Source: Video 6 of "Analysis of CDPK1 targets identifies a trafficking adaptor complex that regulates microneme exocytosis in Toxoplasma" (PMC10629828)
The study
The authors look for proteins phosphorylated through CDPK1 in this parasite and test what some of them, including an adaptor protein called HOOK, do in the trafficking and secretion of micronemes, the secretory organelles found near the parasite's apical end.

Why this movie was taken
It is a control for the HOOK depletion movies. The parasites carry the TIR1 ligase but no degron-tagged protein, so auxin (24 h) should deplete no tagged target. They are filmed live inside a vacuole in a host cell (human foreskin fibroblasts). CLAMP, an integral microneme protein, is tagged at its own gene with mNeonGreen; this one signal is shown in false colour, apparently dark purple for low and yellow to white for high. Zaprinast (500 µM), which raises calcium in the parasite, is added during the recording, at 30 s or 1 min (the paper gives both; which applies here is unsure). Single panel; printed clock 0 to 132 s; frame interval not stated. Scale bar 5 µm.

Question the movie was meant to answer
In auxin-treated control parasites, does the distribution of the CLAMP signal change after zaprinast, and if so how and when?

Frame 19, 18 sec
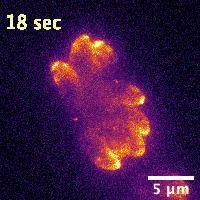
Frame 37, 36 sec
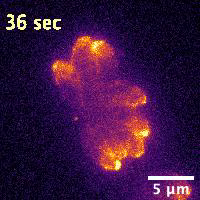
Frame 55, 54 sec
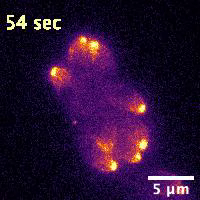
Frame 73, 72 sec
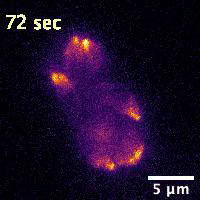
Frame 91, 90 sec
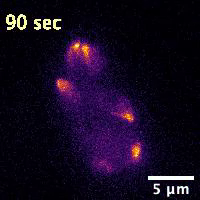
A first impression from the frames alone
CLAMP-positive micronemes gather into compact apical caps in every visible parasite within one or two time points. Seen: at 42 s CLAMP is graded over the apical region. By 48 s some tips sharpen, and by 54 s all seven visible apices carry a compact cap while the rest of the vacuole dims. Cells facing different directions change together, which bleaching, drift or a single tilt explains poorly. Known: calcium signalling drives microneme exocytosis. Inference: a pool stored along the sides moves to the apex within about 12 s, as a step separate from secretion. Near-synchrony could come from uniform drug exposure or from a signal shared between sisters joined at their bases.

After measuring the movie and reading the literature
Calcium trigger gathers parasite secretory organelles at tips
In the one vacuole filmed here, about 20 seconds after the likely time of adding a calcium-raising drug, 7 of 7 visible parasites gathered a secretory-organelle marker into a bright spot at the front tip, a response the source paper already shows with this vacuole and measures.

Not tested here: secretion, calcium, a second microneme marker and raw 3D stacks. So the claims of a lateral source and of a step separate from secretion stay inference.

What is seen is sound. Between 42 and 54 s, three images taken 6 s apart, CLAMP gathers into a compact cap at 7 of 7 visible tips. The median tip/body ratio goes from 1.80 to 2.95, with onset at 48 s in four cells and 54 s in three. In absolute terms 7 of 7 tips brighten, by 6 to 74%, while the vacuole dims. The cell at 6% is marginal on that measure. Bleaching cannot brighten tips. A jump at 30 s, also present with DMSO, probably marks liquid addition, which puts onset 18 to 24 s after it.

The response repeats. In Video 5 the tips rise in 7 of 8 cells at the same time; in Video 2, 7 of 8 rise later, from 78 to 90 s. With CDPK1 inhibited, 0 of 8 rise and 0 of 8 meet the ratio criterion.

Two control results count against a simple reading. With DMSO the ratio criterion is crossed late in 5 of 8 cells, at 72 to 90 s, although tips there rise by no more than 3% in the matching window. With HOOK depleted no cell meets the ratio criterion, yet 4 of 8 tips brighten, three by 17 to 18%, in a movie whose tips also fluctuate before addition. Neither measure is specific alone; together they separate the movies. Each movie is one vacuole, so dependence on CDPK1 and HOOK rests on the paper's counts. The HOOK-tagged line fails to relocalise even without auxin, so Video 9 alone does not isolate depletion.

The lateral source is weakly supported: the flank share falls here, hardly in Video 5, and not in Video 2. Near-synchrony is real at 6 s sampling, but one shared drug exposure explains it as well as a signal between sisters.

The source paper already reports this. It defines the response, cites this video, shows visibly this vacuole in Figure 6E and plots many parasites in Figure 6F. Figure 7 shows fewer apical micronemes in fixed HOOK-depleted parasites; Figure 4 shows their egress intact. Literature searches found related secretion and HOOK papers, none changing this. What is left, onset time and synchrony, is small and has an ordinary explanation.

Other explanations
1. Photobleaching or display scaling: about 2%. For: every movie except early Video 9 loses signal, and the tip/body ratio does drift up late with DMSO in 5 of 8 cells. Against: absolute tips brighten in 7 of 7 cells here.
2. Focus shift, tilt or liquid addition: about 4%. For: brightness jumps at 30 s, and Video 9 tips fluctuate by up to 30%. Against: the jump precedes capping by 18-24 s and occurs with DMSO without capping; the legend calls the matching figure panels maximum intensity projections; cells facing different ways change together. No raw stack was available to test it.
3. Conoid extrusion or cell-shape change compacting the same pool, as a contributor: perhaps 20%. For: calcium triggers extrusion (established). No conoid marker, so untested.
4. Near-synchrony from a signal shared between sisters rather than one drug exposure: untested; 6 s sampling and bath addition cannot separate them.

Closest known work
PMC10629828 (source, opened): nearest; same response, reporter and vacuole, quantified. Left over: onset timing and within-vacuole synchrony, which I did not find in the passages read. It cites Sidik 2016b for visualising relocalisation; not found or opened.
PMC10294612 (HOOK-FTS-HIP, opened by keyword): same complex, secretion and egress defects; no live CLAMP relocalisation in passages returned.
PMC10653799 (CDPK2A, opened by keyword): zaprinast secretion assay; no relocalisation passage found.
PMC10690463 (CLAMP complex, opened by keyword): CLAMP and calcium-dependent secretion; no relocalisation passage found.
PMC9882037 (source preprint): not opened.

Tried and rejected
Bleaching: rejected for this movie, absolute tips rise in 7 of 7 cells. Tip/body ratio as sole evidence: rejected, because DMSO crosses it late in 5 of 8 cells. Absolute tip rise as sole evidence: also imperfect, because HOOK-depleted tips rise in 4 of 8 cells; the two measures together separate the movies. Addition artefact: jump at 30 s also with DMSO. Redistribution budget: the flank loss matches much of the cap gain only in Video 6. Signal sharing: not resolvable.

